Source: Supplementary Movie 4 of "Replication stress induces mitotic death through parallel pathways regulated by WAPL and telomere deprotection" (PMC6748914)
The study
The authors slow or block DNA replication in cultured human cells with drugs, film the cells for many hours, and ask what becomes of them and which proteins and pathways are involved.

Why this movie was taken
It looks closely at cells lacking BAX and BAK, two BCL-2 family proteins essential for apoptosis through their role in permeabilising the mitochondrial outer membrane. The cells are HT1080 6TG (p53-mutant human fibrosarcoma line), BAX BAK double knockout, treated with 1 µM aphidicolin, which inhibits family B DNA polymerases. They express the histone H2B-mCherry (red), which marks chromatin; the grey image is transmitted-light DIC. Single panel, spinning disk confocal. The counter at top left (mCherry, TL DIC) is in hours and runs from 0 to 15 over 151 frames, so about 6 min per frame; how 0 relates to the time of drug addition is not stated. Scale bar 20 µm.

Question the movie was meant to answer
What happens to the chromatin and nuclei of BAX BAK knockout cells over hours in aphidicolin?

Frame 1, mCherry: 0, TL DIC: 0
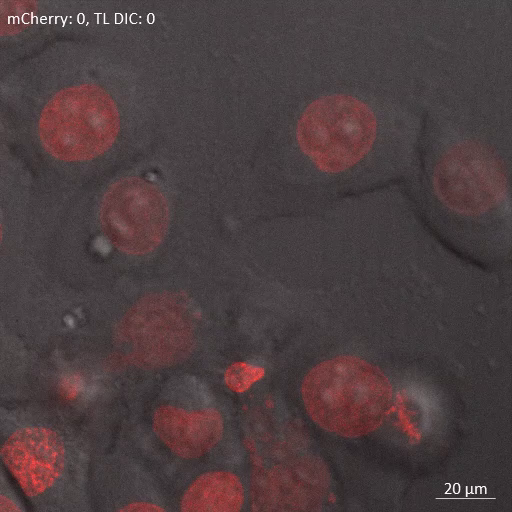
These human fibrosarcoma cells must copy their DNA in S phase before condensing it and dividing. Aphidicolin inhibits the family B polymerases (alpha, delta, epsilon) that do the copying, so forks slow or stall, and checkpoint signalling through ATR normally holds cells back from mitosis. Mutant p53 weakens one arm of that response. Without BAX and BAK, the mitochondrial outer membrane should not be permeabilised, so the usual intrinsic apoptotic route is closed. The movie asks what chromatin does when stressed cells cannot readily die that way.

Most cells are in interphase: H2B-mCherry fills smooth, rounded nuclei with decondensed chromatin, and DIC shows nucleoli inside, as in the two enlarged cells. Many of these nuclei are about 25 µm across, which is large and would fit cells that kept growing while replication was held up, though higher ploidy or flattening could also explain it.

The population is already mixed. One rounded cell beside a large nucleus carries condensed, irregular chromatin and is probably in mitosis. A nucleus near the lower left has coarse, bright clumps, perhaps prophase-like condensation or early damage. Nearby lie a small, dense chromatin mass and a dim, patchy nucleus with separate fragments, suggesting that some cells were already abnormal when filming began.

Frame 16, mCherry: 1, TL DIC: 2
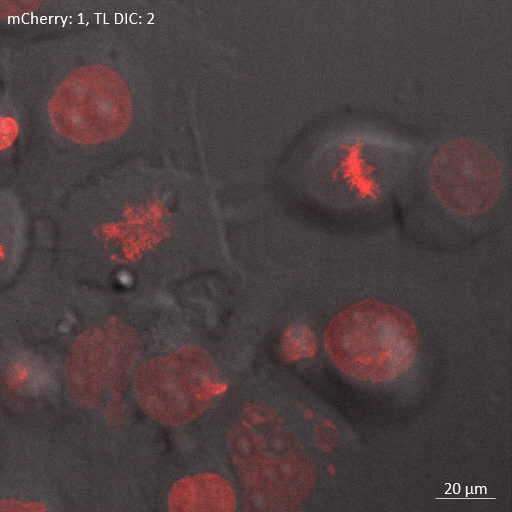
Two more cells have entered mitosis, so aphidicolin and the checkpoint are not holding every cell in interphase. The large nucleus at upper right condensed its chromatin abruptly, within about 18 min. Its chromosomes then went from a loose cluster to a radial mass with protruding arms, and finally to a rough plate as the cell rounded. Spindle microtubules are therefore probably capturing chromosomes and drawing them to the equator. After roughly 40 min there is no anaphase, but it is too early to call this an arrest. The second cell, to its left, condensed only in the last minutes and is still flat. Whether either finished replication cannot be seen.

The earlier mitotic chromatin now overlaps its neighbour's large nucleus, and a small rounded chromatin body has appeared on the other side. It could be a reforming nucleus, but I cannot trace its origin. A very dense, bent piece of chromatin also came into view at lower left for about 12 min, perhaps a loose dead or dying cell.

The dim, fragmented nucleus now resolves into decondensed lobes with rounded micronuclei, so it more likely records an earlier faulty mitosis than damage in progress.

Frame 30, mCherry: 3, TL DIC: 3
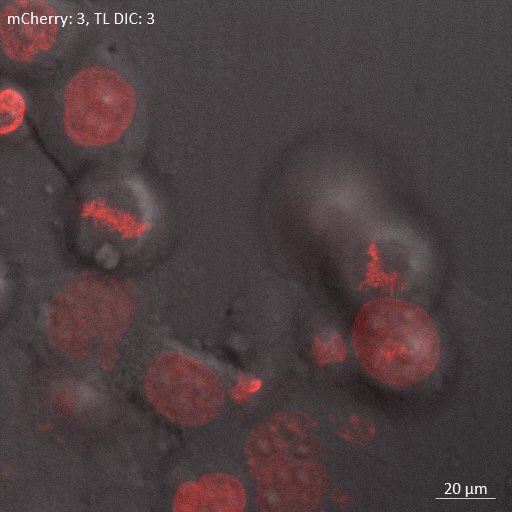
The mitotic cells are being held before anaphase, probably because the spindle assembly checkpoint is keeping APC/C-Cdc20 inhibited. The cell on the left rounded up and aligned its chromosomes into a plate within about an hour, yet its sister chromatids have not separated after roughly 90 min in mitosis. In unstressed human cells this step often takes under an hour. Its ragged plate suggests that some kinetochore attachments are still faulty, though DIC cannot show them.

The first upper-right cell kept its plate for at least another 36 min, then rose out of focus, so its outcome is unknown. Its dim-nucleus neighbour moved against it and condensed its chromatin within about 12 min. Its chromosomes formed a radial array, then a bent, L-shaped plate, perhaps on a multipolar or tilted spindle.

The chromatin overlapping the large lower nucleus remains a condensed band, consistent with mitosis lasting at least about 3 h. The small dense chromatin mass that had touched the edge of the central nucleus now lies clear of it, so it is a separate body.

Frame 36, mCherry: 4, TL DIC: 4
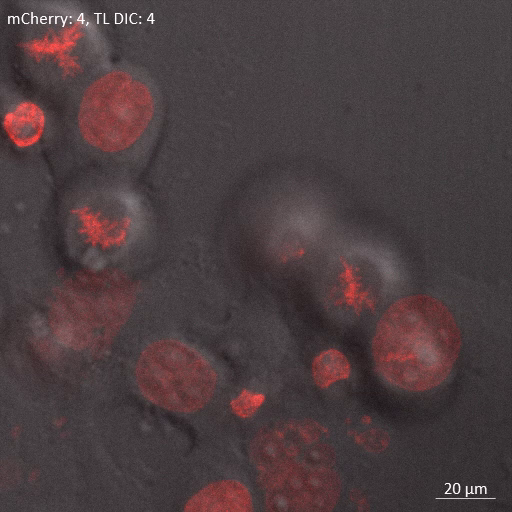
The mitotic arrest is continuing, and one cell now seems to be losing the alignment it had reached. The left cell, about 2 h into mitosis, held a nearly straight plate, but over about 30 min its chromosomes bent and spread into a broad, ragged V without separating into two sets. Sister cohesion may be failing under prolonged spindle pull (cohesion fatigue), though a rotating spindle or an extra pole could look similar.

The top-left cell has joined them: its coarsely condensed, prophase-like chromatin became free chromosomes within about 6 min, then a branched array with three arms, suggesting a multipolar spindle. The right-hand cell's L-shaped plate briefly straightened, then sprouted side arms again, so its alignment is unstable.

In the first upper-right cell, a little condensed chromatin returned to focus, consistent with continuing mitosis at about 2.5 h. The band over the large nucleus also persists. No anaphase or cell death is visible.

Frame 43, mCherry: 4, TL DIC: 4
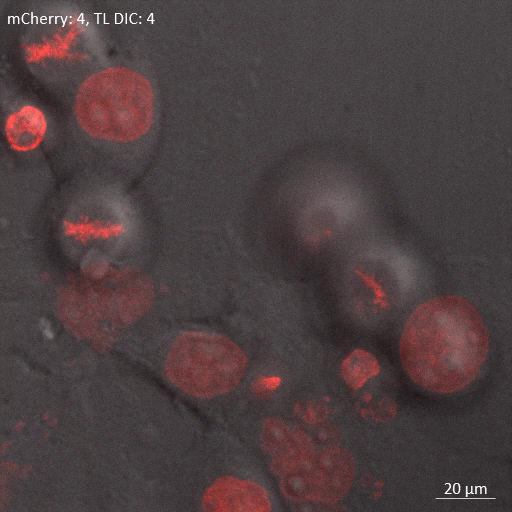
The arrested cells are still pulling their chromosomes into line, so their spindles remain active while anaphase is withheld. The left cell, now more than 2.5 h into mitosis, drew its broad V into a narrow bent band and then, over about 30 min, into a straight plate. This weakens my suggestion of cohesion fatigue, because chromatids that have lost cohesion rarely re-form a tight plate; a tilted or rotating spindle, or chromosomes that slipped and recongressed, fits better. The right-hand cell likewise drew in most of its side arms and formed a thinner plate, though some chromatin still strays at one end, which may be enough to keep the spindle assembly checkpoint signalling.

The top-left cell has gathered more chromosomes into one main band but keeps a side arm, so an extra pole remains possible.

The condensed band over the large lower nucleus faded within about 20 min, without visible separation. It may simply have left the focal plane, so its fate is unknown. The interphase and multilobed nuclei stay intact.

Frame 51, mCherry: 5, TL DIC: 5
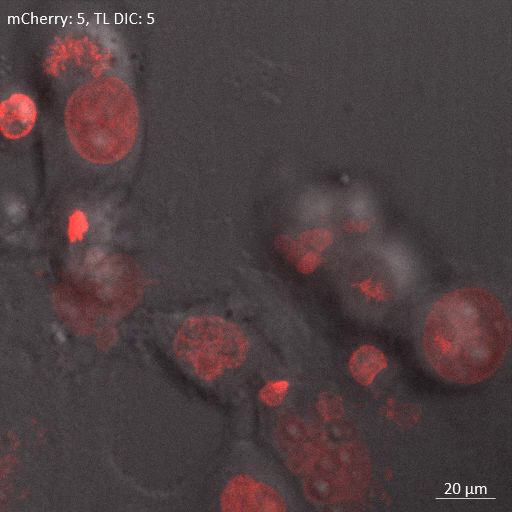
The long arrest is ending in two cells, though without a clear anaphase in either. In the first upper-right cell, after roughly 4 h in mitosis, the rounded body abruptly became irregular, and within about 20 min smooth, rounded, dimmer chromatin masses appeared, one lying apart. These are probably nuclei reforming around scattered chromosomes after slippage (falling cyclin B without proper segregation) or a multipolar exit; BAX/BAK-independent fragmentation is less likely but not excluded.

The left cell took a different course after about 3.5 h: its plate bent, broke up, then within about 12 min collapsed into a compact, smooth clump, about a third brighter than its mitotic chromosomes, as the rounded outline was lost and small pale bodies appeared around it. Compaction with loss of the cell outline points towards death in mitosis, by a route that does not need BAX or BAK; a disordered exit is still possible.

The top-left cell's chromosomes scattered from their band, which fits cohesion fatigue or a failing or rotated spindle. The right-hand plate has become a loose cluster. A little condensed chromatin reappeared over the large lower nucleus, so the banded cell had probably only left focus. Meanwhile the central interphase nucleus condensed into coarse threads within about 12 min, a prophase-like change, so mitotic entry continues.

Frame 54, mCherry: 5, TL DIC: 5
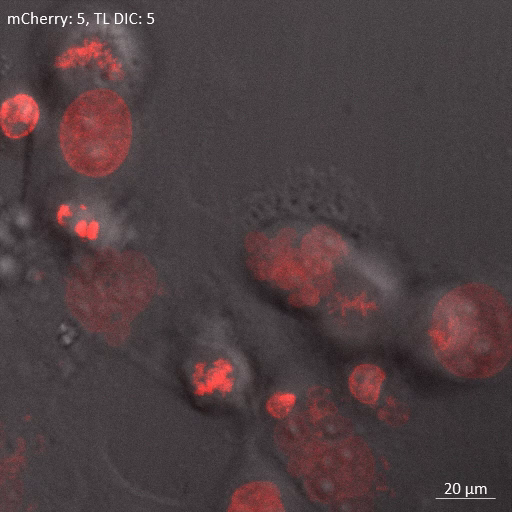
The first upper-right cell has now clearly left mitosis alive. Over about 18 min its separate chromatin masses flattened together into a large, multilobed nucleus with soft, decondensed chromatin, while the cell began to lose its rounded shape and spread a thin margin. This favours slippage or a failed multipolar exit, with nuclear envelopes probably re-forming around scattered chromosome groups, and weakens the fragmentation reading. It also resembles the lobed interphase nuclei nearby, which may have formed the same way.

The left cell differs: its dense clump split within about 6 min, then resolved into several smooth, compact, unequal pieces that stay as bright as the clump, and its round outline has not returned. Hypercondensed pieces without spreading fit death-related fragmentation better than the decondensing exit of its neighbour, although a disordered segregation is not excluded.

The central cell progressed from prophase-like threads to a tangle of free chromosomes within about 6 min, then rounded up as they drew together. The top-left cell is regathering its scattered chromosomes into a curved band, which argues against complete loss of cohesion, and the right-hand cell still holds a ragged, unseparated array.

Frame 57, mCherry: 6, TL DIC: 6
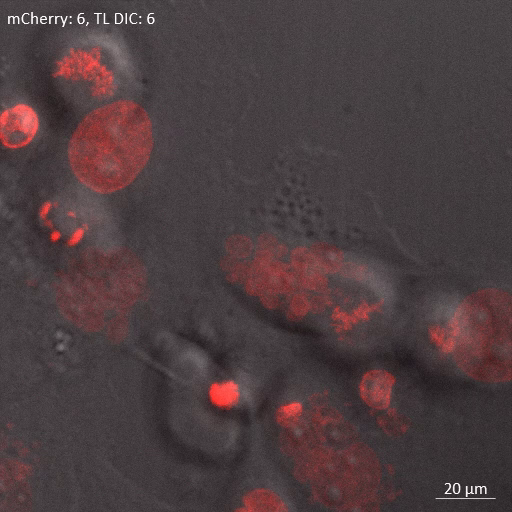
The central cell's mitosis has taken an abnormal turn. Instead of forming a plate, its chromosomes drew together and collapsed within about 12 min into a dense, smooth-edged clump at one side, while the cell body threw out large, pale bulges. Strong cortical contraction or membrane failure could cause such bulging, so this may be the start of a BAX/BAK-independent death. A disordered mitotic exit is also possible, because chromosomes cluster tightly then too, but the cell condensed its chromatin well under an hour ago, early for slippage.

The left cell's pieces have moved apart into a ring of dense, smooth fragments and have stayed hypercondensed for about 40 min since the collapse, which makes death the likelier reading. In contrast, the first upper-right cell's nucleus softened in less time and is spreading into many round, decondensed lobes, which strengthens the case for nuclear envelopes re-forming around scattered chromosomes.

The top-left and right-hand cells remain in mitosis without separation. Condensed chromatin also shows beside the far-right interphase nucleus, in what looks like a separate rounded cell, possibly the earlier band returning to focus.

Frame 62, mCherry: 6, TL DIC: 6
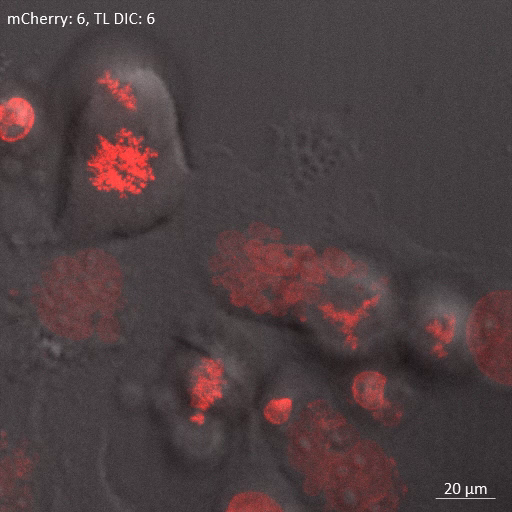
Another cell has entered mitosis. The large interphase nucleus below the top-left cell kept smooth chromatin at first, then shrank slightly, condensed into coarse threads and released free chromosome arms, all within about 12 to 18 min. Such speed fits switch-like activation of cyclin B-Cdk1, with the nuclear envelope probably breaking down in the last step. The cell rounded against its mitotic neighbour, but the two probably have separate cytoplasm, since this nucleus stayed in interphase beside mitotic chromatin for about 3 h.

The central cell needs a correction: its dense clump reopened within about 6 min into a band of condensed chromosomes, clumped again, then extended into a ragged plate with a stray piece. The clump was therefore probably a transient or end-on view of mitotic chromosomes, and the bulging may be a contractile cortex, although continued blebbing with misshapen chromatin still leaves death possible.

The top-left band shortened into a narrower plate, while the right-hand cell's three-armed array persists, favouring a multipolar spindle. The left cell's dense pieces shifted across the lower multilobed nucleus and left view without ever decondensing, about an hour after they first collapsed, so that cell probably died in mitosis.

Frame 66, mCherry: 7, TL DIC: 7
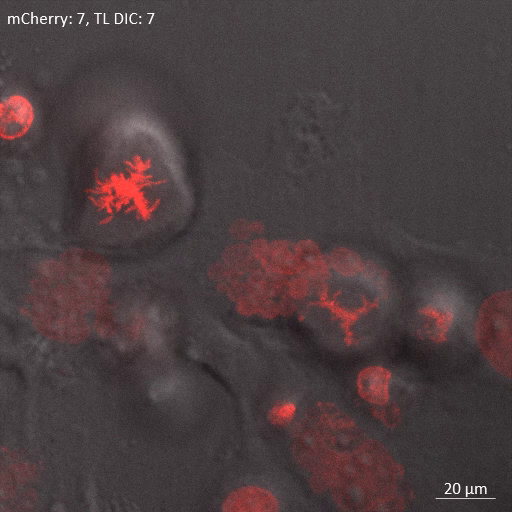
The newly entered mitotic cell at the top left has begun prometaphase congression. Over about 24 min, its loose, round cluster of chromosomes drew into a dense, branched centre with arms pointing outward. Spindle microtubules are probably pulling kinetochores inward while chromokinesins push the arms away from the poles. It has no plate yet, which is normal this early. Its neighbour's plate faded in place, most likely by leaving focus, so its fate is unknown.

The central cell pushed out several large bulges while its plate turned. It then shifted roughly 20 µm within about 6 min, its chromatin now a compact clump, and blurred out of focus. Strong actomyosin contraction with weak adhesion could drive this. Death remains possible, as neither segregation nor decondensation was seen.

The right-hand cell's chromosomes have sharpened into a thin, three-armed figure after more than 4 h in mitosis, strengthening the case for a tripolar spindle that still withholds anaphase. The multilobed nuclei remain decondensed and intact.

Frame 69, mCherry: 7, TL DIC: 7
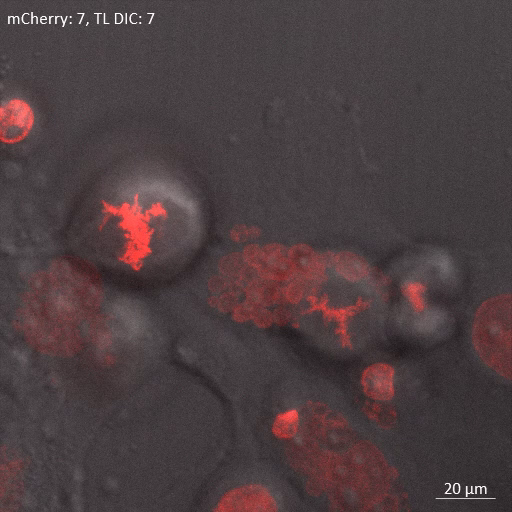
The recently entered top-left cell has moved from prometaphase towards metaphase, but its alignment is faulty. Over about 18 min its radial chromosomes drew into a thick band, most of the change coming within one 6 min step. Arms remain splayed at one end as the cell rounds further. Kinetochore capture and congression clearly work, while the Y-like figure suggests an extra spindle pole or unattached stragglers. The right-hand cell still holds its three-armed array without anaphase, so this may be a recurring defect.

The small rounded cell near the far-right interphase nucleus has become two-lobed, with compact, undivided chromatin by the cleft. It may be furrowing without segregation, though cortical blebbing before death could look similar.

Dense, bar-like chromatin came briefly into focus below the left multilobed nucleus. It may be the displaced central cell, still condensed, but its identity is uncertain.

The upper multilobed nucleus shows more distinct, rimmed lobes, supporting separately enclosed micronuclei.

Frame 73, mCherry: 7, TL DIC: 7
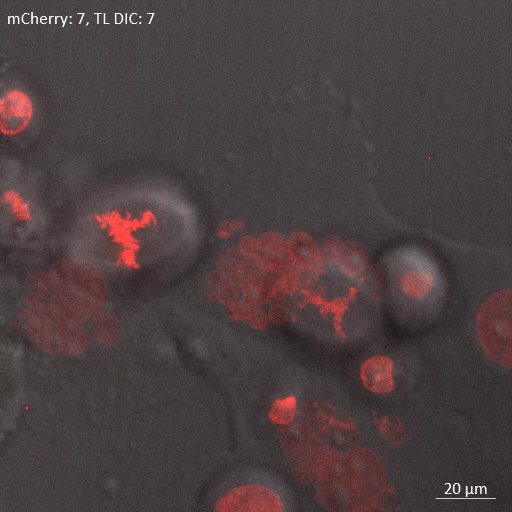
The small rounded cell near the far-right nucleus seems to be leaving mitosis without dividing. Its cleft vanished within about 12 min and it became a single round body. Its compact chromatin meanwhile spread into a larger, smoother, dimmer disc, with no second mass. Slippage fits: Cdk1 activity falls, a furrow starts and regresses, and one undivided nucleus re-forms. If this is the cell whose condensed band overlapped the large nucleus from the first frames, as its position suggests, it had been in mitosis for about 7 h. Loss of focus could also soften the chromatin, and a subsiding bleb could mimic furrow regression, but there is no fragmentation to support death.

The top-left cell still holds anaphase back. Its straggling arms drew in, leaving a cleaner Y with three branches, which strengthens the case for three spindle poles over a few unattached chromosomes. The right-hand cell keeps its own three-armed array.

A bar of condensed chromatin came into view at the far left, so another cell there is probably also in mitosis; whether it is one of the lost cells is unclear. The multilobed nuclei remain intact.

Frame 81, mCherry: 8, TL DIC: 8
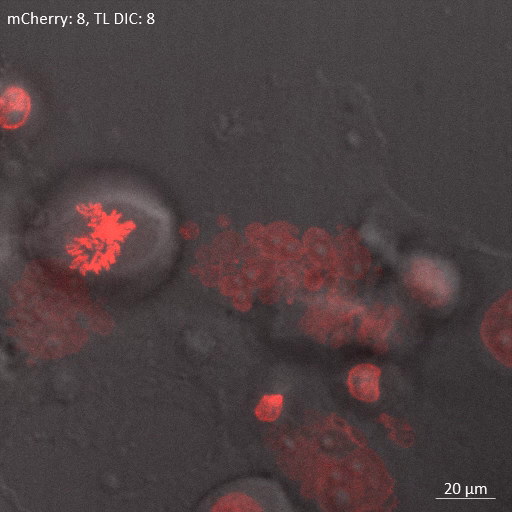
The right-hand cell's arrest has broken after roughly 5.5 h without a clean anaphase. Its three-armed array held, then broke into scattered pieces within about 6 min; within about 12 min more, broad, soft chromatin patches had replaced it. Mitotic slippage, or a failed multipolar segregation, probably let envelopes start re-forming around scattered chromosomes, as in the first upper-right cell. The patches are slightly out of focus, so separate nuclei and true decondensation are not yet proven, and death is not excluded.

Its small rounded neighbour lengthened while its chromatin stayed smooth and grew larger. That supports my reading of exit without division. A pale protrusion between the two appeared just as the right-hand array broke, and may be cortical blebbing from either cell.

The top-left cell is losing alignment: its Y held for over 30 min, then chromosomes splayed from one side into a fan. Cohesion fatigue or a reorganising spindle could do this, as could a plate tilting to show its face. The multilobed nuclei remain intact.

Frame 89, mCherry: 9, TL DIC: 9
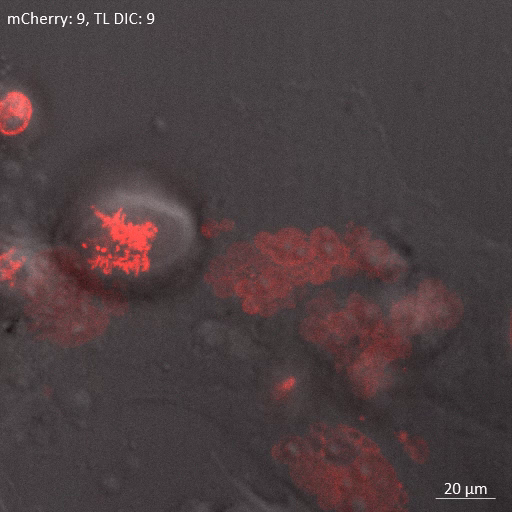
The right-hand cell has now left mitosis alive, which supports slippage or failed multipolar exit over death. Its soft patches sharpened into a cluster of rounded, decondensed lobes while the rounded body flattened over about 40 min. Envelopes have probably re-formed around scattered chromosome groups, giving the same multilobed nucleus as the first upper-right cell. Its small neighbour stays rounded over smooth chromatin, which still fits exit without division; in the last minutes a second, dimmer oval nucleus began to emerge from beside or beneath it, and whether that belongs to the same cell is unclear. The large far-right interphase nucleus moved out of view.

The top-left cell is still in mitosis after about 2.5 h and is losing order. Its fan opened gradually into a dense mass plus a loose row of chromosomes, with small separate dots appearing on one side late on. Because the scatter grew steadily, cohesion fatigue now seems likelier than a tilted plate; the dots could be single chromatids or chromosome fragments from under-replicated DNA.

Clumped, condensed chromatin came into view at the far left, probably another mitotic cell. The compact bodies near the lower nucleus faded, most likely by leaving focus.

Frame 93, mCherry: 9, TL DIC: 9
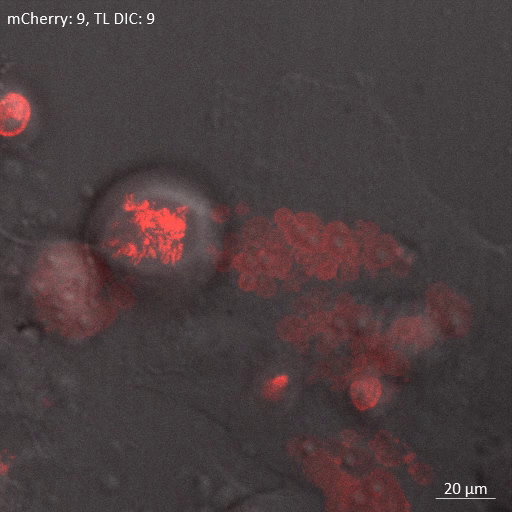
The top-left cell is still arrested before anaphase, now over 3 h into mitosis, and its chromosomes are scattered but not falling apart further. Over about 24 min they kept an open, C-shaped array with one dense arm and a looser row, still fully condensed and not split into two sets, so Cdk1 activity probably remains high. The small dots I offered as chromatids or fragments merged into ordinary-looking chromosome arms within about 6 min; they were more likely chromosomes cut across by the focal plane. With the scatter no longer growing, cohesion fatigue is less secure, and a disorganised or multipolar spindle fits equally well.

The two post-mitotic clusters keep their decondensed lobes, and those of the upper one look more distinct, consistent with separately enclosed nuclei.

The compact, rimmed chromatin body beside the right-hand cluster came back into sharp focus within about 6 min. It is most likely the same small rounded body that has lain near the lower nucleus for hours, so it did not arise from this cell's exit; its steadily dense chromatin suggests a loosely attached dead cell more than a working nucleus.

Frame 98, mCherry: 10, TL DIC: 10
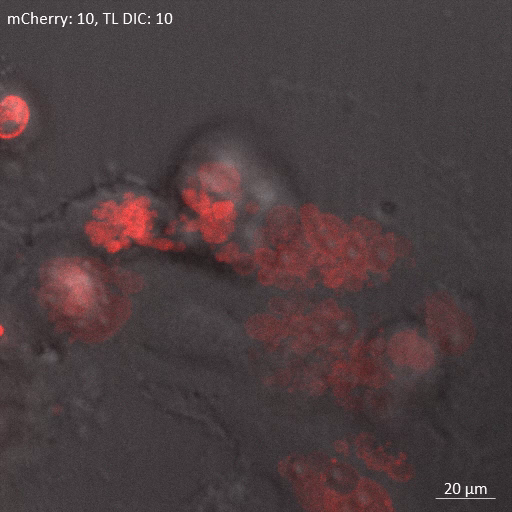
The top-left cell has broken its arrest after more than 3 h, leaving mitosis without an orderly anaphase. Within about 6 min its scattered chromosomes gathered into a thick mass while the round body threw out bulges. In the next two steps the mass stretched and parted into two irregular groups joined by chromatin strands. Cdk1 activity has probably fallen, releasing cortical contraction. The bridges could be sisters still linked by under-replicated DNA, or an undivided mass pinched by a misplaced furrow. The narrowed region between the flatter left part and the rounded right part fits attempted cytokinesis, but complete separation is not shown.

Both groups now have smooth lobes, suggesting decondensation and envelope re-formation. Paler, softer chromatin lies above the right group, out of focus in the rounded body, and could be part of it or another cell's. Death remains possible, but this early course resembles the cells that became multilobed.

A rounded, out-of-focus cell lying over the left multilobed nucleus shows bright, bar-like chromatin on and off, so it may also be in mitosis.

The rimmed body beside the right-hand cluster vanished within about 12 min, together with the other dense mass nearby, while the cluster's lobes stayed; both were probably loose bodies rather than micronuclei.

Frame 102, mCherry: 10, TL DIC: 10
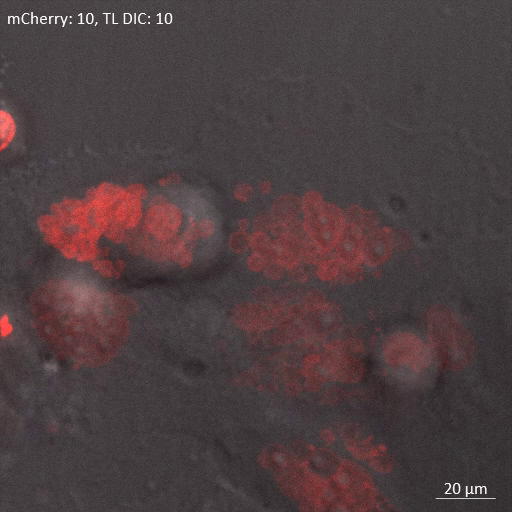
The top-left cell's attempted division has failed, and its chromatin is being rebuilt as one multilobed mass. Its two bright groups stayed apart for about 6 min, then came together within the next 6 min as the narrowed region between them disappeared. A furrow has probably regressed, perhaps blocked by the unsegregated chromatin bridging it. Over the following 12 min the mass swelled into many smooth, softer-edged lobes, so envelopes are probably re-forming around chromosome clusters, and decondensation now favours exit over death.

The dimmer lobed chromatin beside it lies in the rounded body, which settled into focus and flattened somewhat. I had treated this as part of the same cell, but its weaker H2B-mCherry makes a second cell possible, perhaps the neighbour whose plate was lost earlier.

Two small chromatin bodies now lie just off the upper multilobed cluster, probably micronuclei, though their cell of origin is unclear. The older multilobed nuclei remain decondensed and intact.

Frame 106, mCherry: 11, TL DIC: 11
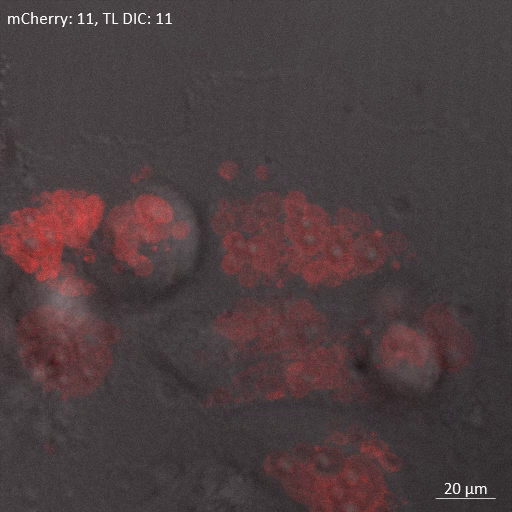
The bright multilobed nucleus and the dimmer lobed chromatin beside it now look like they belong to two cells. Over about 24 min a clear, dark gap several micrometres wide opened between them, the bright mass moving away while the dimmer set stayed inside its own rounded body. This favours the second-cell reading, although late separation of sister cells is still possible.

The bright cell appears to be settling into interphase: its chromatin kept smooth lobes, and pale, nucleolus-like spots are clearer in some, consistent with decondensation and resumed nuclear function. The neighbour remains round, and its chromatin resolved from an overlapping disc into one large lobe and several unequal smaller ones. These are probably separately enclosed nuclei, since the pieces stay soft-edged, though death-related fragmentation is not excluded while the cell remains round.

The rounded cell near the far-right nucleus keeps smooth, now indented chromatin, with no sign of recondensing. The older multilobed nuclei persist intact; the lower one's small lobes trail along one side, perhaps drawn out as the cell spreads.

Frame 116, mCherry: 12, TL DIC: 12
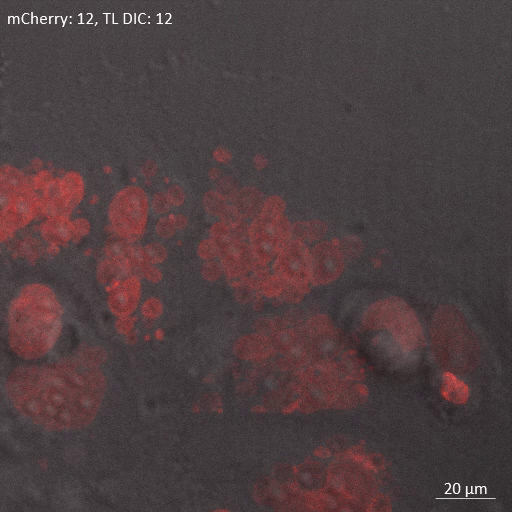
The dimmer multilobed cell has left mitosis alive, which settles my earlier doubt about death-related fragmentation. It stayed round at first, then flattened within about 12 min, probably as cortical tension fell and adhesions re-formed. Its overlapping lobes spread into a row of smooth, separate bodies: a large oval nucleus, several smaller ones and scattered micronuclei. Envelopes have probably closed around individual chromosome groups, leaving unequal nuclei in one cell. The bright neighbour's lobes also separated more clearly as it spread.

Below them, a pale rounded cell shows a different nucleus, single and smooth, about 18 by 25 µm. Its chromatin looked bar-like shortly before, but the change took only about 6 min, so a nucleus turning or settling into focus is likelier than mitotic exit.

A small cell with very dense, fragmented chromatin appeared briefly above the upper cluster, and a compact clump now sits beside the far-right nucleus. These may be loose dead cells, so some death remains possible, but none was seen happening.

